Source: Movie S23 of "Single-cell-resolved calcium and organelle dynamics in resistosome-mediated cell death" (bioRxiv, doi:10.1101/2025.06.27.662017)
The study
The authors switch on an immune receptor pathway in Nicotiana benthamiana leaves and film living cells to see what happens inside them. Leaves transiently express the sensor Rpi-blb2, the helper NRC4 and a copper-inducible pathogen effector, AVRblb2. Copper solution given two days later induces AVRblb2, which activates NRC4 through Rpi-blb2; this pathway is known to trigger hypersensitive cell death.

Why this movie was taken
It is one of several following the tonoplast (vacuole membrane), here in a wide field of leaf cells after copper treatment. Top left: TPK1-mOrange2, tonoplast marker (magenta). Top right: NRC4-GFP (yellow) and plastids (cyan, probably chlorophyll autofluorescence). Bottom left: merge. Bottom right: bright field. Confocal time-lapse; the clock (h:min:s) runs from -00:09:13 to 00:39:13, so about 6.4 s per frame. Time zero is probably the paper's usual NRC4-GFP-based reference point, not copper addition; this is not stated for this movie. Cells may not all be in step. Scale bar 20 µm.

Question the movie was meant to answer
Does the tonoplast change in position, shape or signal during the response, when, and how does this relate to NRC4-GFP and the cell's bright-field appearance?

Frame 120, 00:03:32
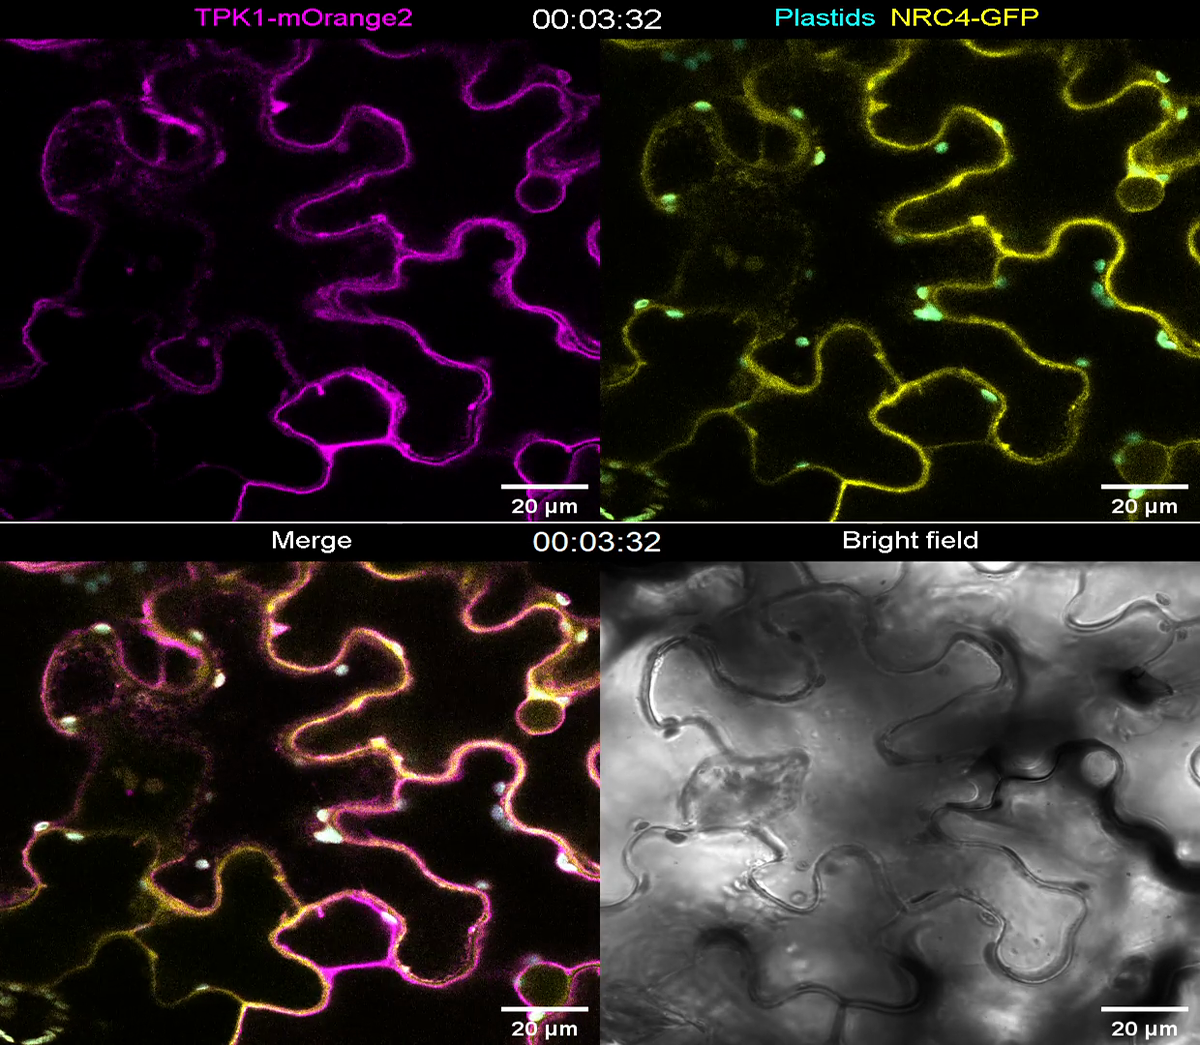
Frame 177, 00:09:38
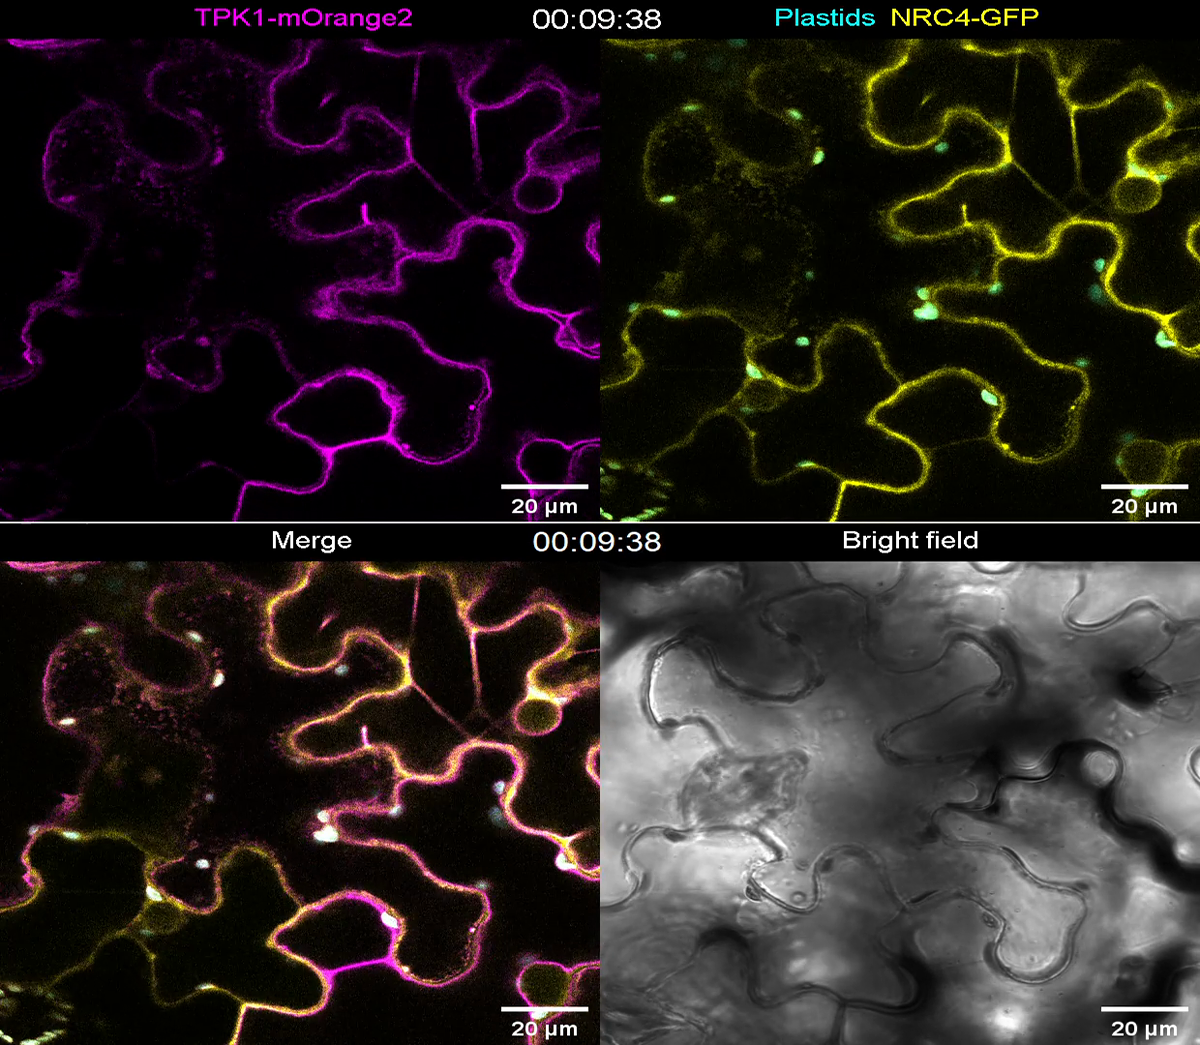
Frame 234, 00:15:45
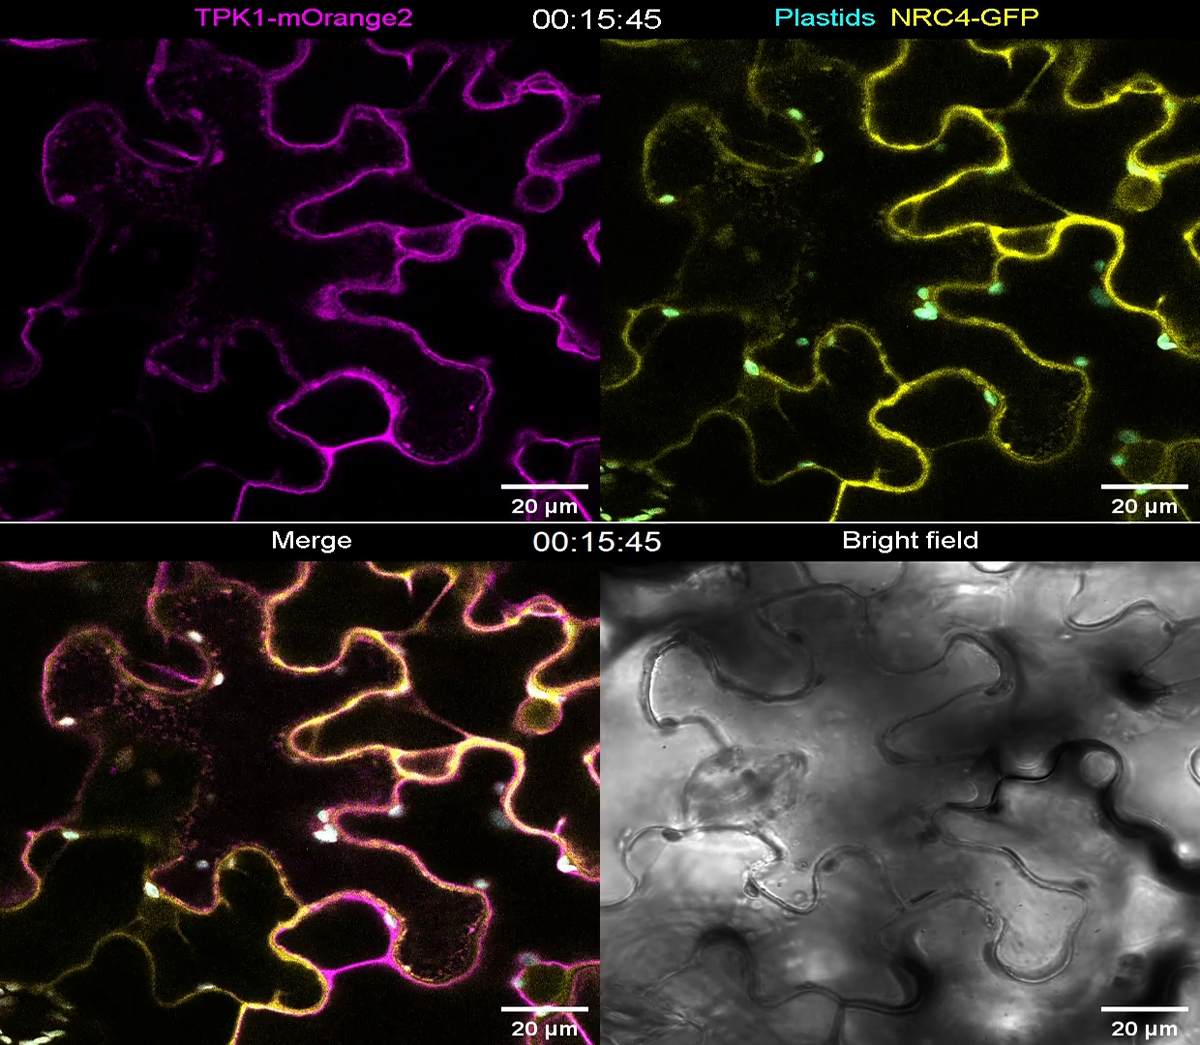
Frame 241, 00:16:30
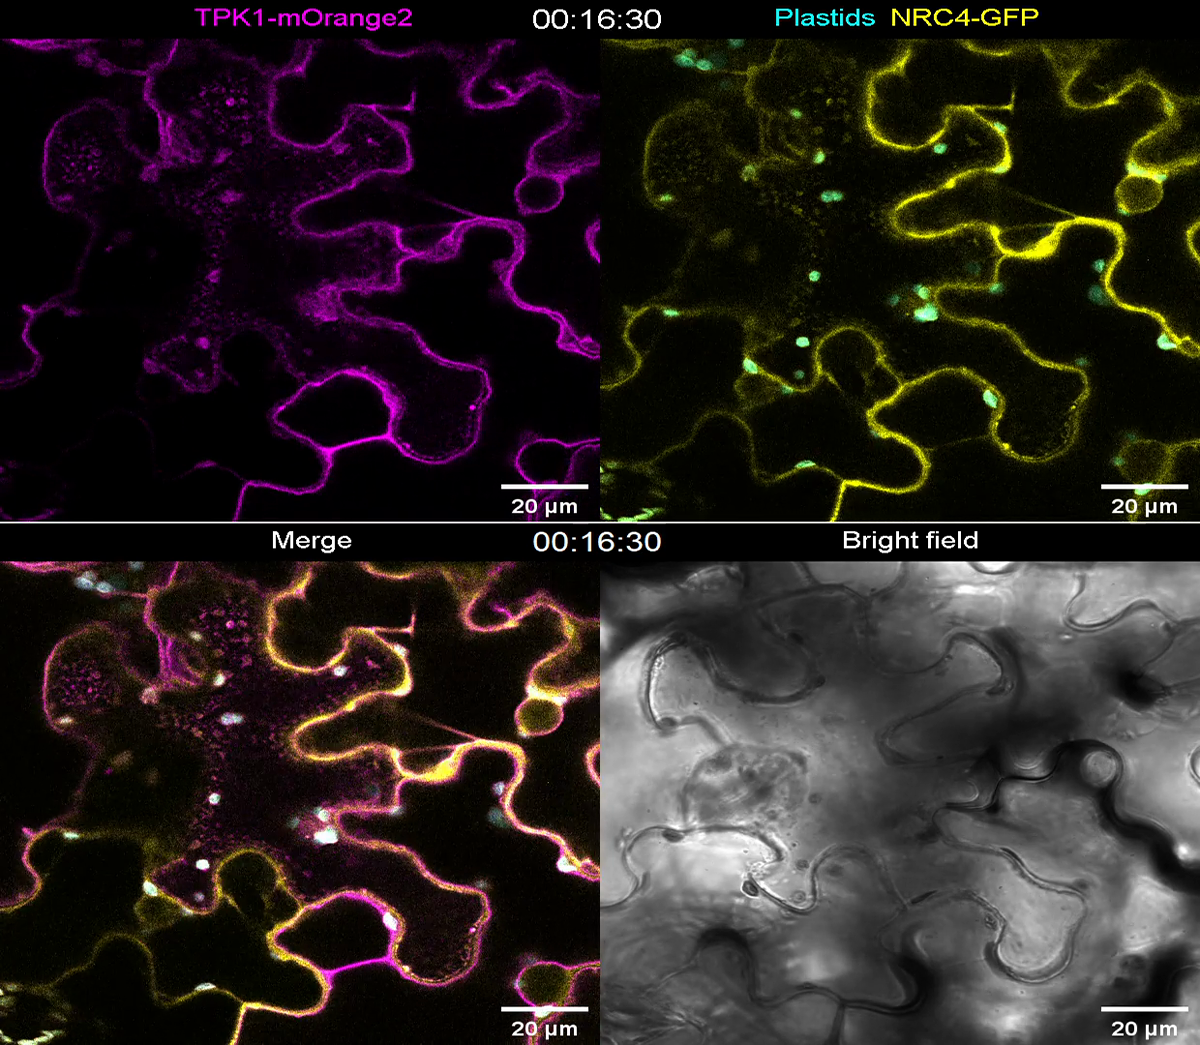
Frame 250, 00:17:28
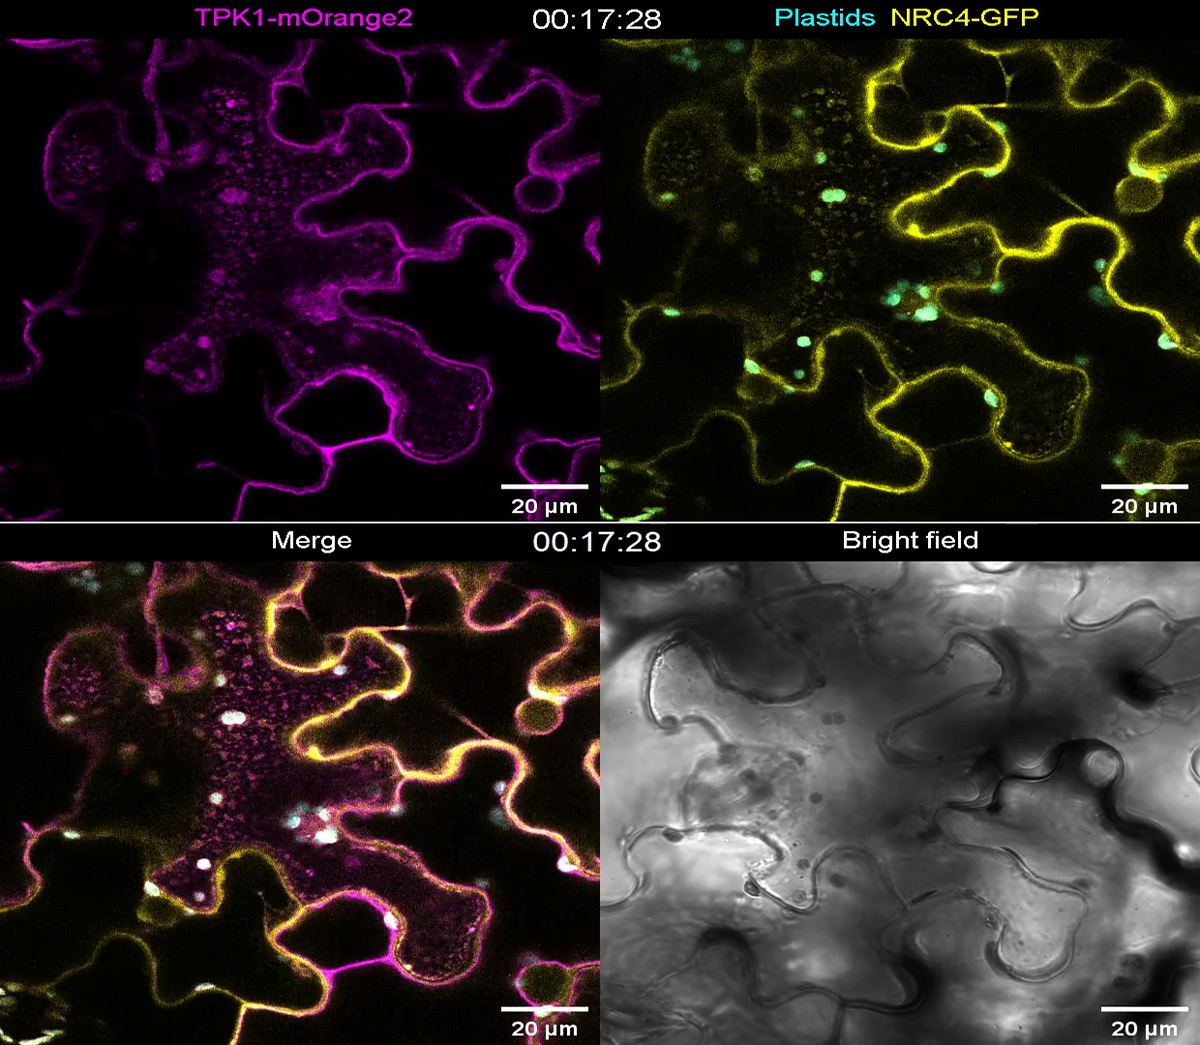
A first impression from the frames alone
Smooth tonoplast and cytoplasm break into immobile, coarsening patches positive for both TPK1 and NRC4-GFP, with the vacuole still dark. Seen: a layer that was smooth before time zero becomes finely then coarsely speckled from about 02:00, TPK1 and NRC4-GFP match closely, and the speckles hold their positions for over ten minutes. Ordinary NRC4 plasma-membrane puncta would not require a tonoplast protein in the same pattern. Inference: cytoplasm may be gathering into islands wrapped in tonoplast, with the tonoplast pressed near the plasma membrane between them. Tonoplast vesiculation, or NRC4 at tonoplast/plasma-membrane contacts, are alternatives. This early remodelling would precede any visible turgor loss.

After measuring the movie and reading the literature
Vacuole membrane turns patchy before the cell collapses
In one filmed leaf cell with its immune receptor switched on, the thin layer of cytoplasm and vacuole membrane under the surface became patchy about 12 minutes before the cell collapsed and then stayed still, with the receptor NRC4 sharing much of the pattern; what the patches are was not tested.

What the patches are is untested: no opened movie combines TPK1 with a free cytosolic or vacuole-lumen marker.

What is seen is this. The one cell that collapses in Movie S23, from about 16 minutes, changes earlier under its surface. Between about 3 and 6 minutes its smooth TPK1 layer becomes patchy in 3 of 3 face-on regions. In the main region contrast doubles and coverage falls to 15 per cent, and the spots hold their positions until collapse. Bright-field drift is at most 0.1 pixel and no frames repeat. NRC4-GFP shares the pattern at about 0.85, but the channels already correlated at 0.49-0.74. Bleed-through bounds are too small to explain this alone. Coarsening fails: spots sharpen, plateau and become more numerous. The layer was also dimming in both channels before patching, so a small focal change or loss of cytoplasm may contribute; a percentile measure showed no clear change, and the right edge was already speckled by time zero.

Recurrence is partial. In S18 one activated cell forms TPK1 islands 5-10 minutes after NRC4 puncta, while its unreacted neighbour stays smooth. When that neighbour activates, its TPK1 dims without patching in the 5 minutes left. In S19 the central cell becomes mottled by eye, which my measure did not detect, and another cell with NRC4 filaments shows no patches. That is 2 of 4 activated cells outside S23. Nor does TPK1/NRC4 matching rise with patching in S18 or exceed its starting value much in S19. Bright puncta and filaments form over smooth TPK1.

The first reader's refutation test, cytosol staying smooth, is not met: in the S4 cell cytosolic mRFP opens gaps about two minutes before most bright NRC4 puncta and freezes. Yet those gaps are larger than the S23 patches, mRFP dims at the same time, and mRFP and NRC4 then diverge. I give 45 per cent to cytoplasm withdrawing into islands with tonoplast following, and 30 per cent to real tonoplast fragmentation or TPK1 loss. In S23 NRC4 reaches its final pattern before TPK1 in 2 of 3 regions, which fits cytoplasm first but also NRC4 contact sites.

The source paper already plots the core event: Figure S11D shows TPK1 coverage falling and patches forming, read as loss of tonoplast integrity. PML5 work (PMC11467418) describes vacuolar fragmentation by a tonoplast receptor, a different form. What is left as new is small: a measured, immobile co-pattern in one cell, and the question whether the coverage drop means membrane failure. TPK1 with free cytosolic protein and a lumen marker in one cell would decide.

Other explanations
(1) Tonoplast fragments or loses TPK1, the authors' 'loss of tonoplast integrity': about 30%. For: TPK1 halves; in S18's upper cell TPK1 falls 133 to 50 without patching; strands bleb (Fig. 6G). Against: NRC4 shares the gaps in S23. The dark vacuole is weak evidence against it, since no lumen marker is present.
(2) NRC4 membrane clusters or contact sites organise the tonoplast: about 12%. For: NRC4 pattern earlier in 2 of 3 regions of 1 cell. Against: bright puncta and filaments lie over smooth TPK1 in S18 and S19.
(3) ER vesicles or stalled organelles shaping both channels: about 8%; ER turns to dots at time zero (Fig. 6A); never imaged with TPK1.
(4) Small z change, bleaching or bleed-through as sole cause: about 5%; z not fully excluded.

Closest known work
Nearest: the source preprint (opened), which already shows and plots the TPK1 patching. Left as new: only the measured TPK1/NRC4 co-pattern and immobility in one cell, and the untested reading of the coverage drop.
PMC11467418 (PML5; passages opened): activated NLR on Golgi/tonoplast with vacuolar fragmentation in N. benthamiana; there the receptor sits on the tonoplast and the whole vacuole changes shape.
PMC3466136 (lace plant; passages opened): vesicles, organelle aggregates and tonoplast rupture about 20 min before plasma-membrane collapse; developmental death, no fixed cortical patches in the passages read.
PMC3438137, PMC6662526, PMC11094753: abstracts only, not used as tests.

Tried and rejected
Continued coarsening: rejected. Drift and repeated frames: excluded. Bleed-through alone: insufficient. Percentile ratio in S23: no clear change, limited by off-layer pixels. S19 high-pass contrast did not detect the mottling seen by eye (0.14-0.20 before and after). S18 correlation did not rise with patching. No face-on motile neighbour in S23; the S18 neighbour serves as control. Nothing matching fixed cortical tonoplast patches was found in 9 searches of the open literature.

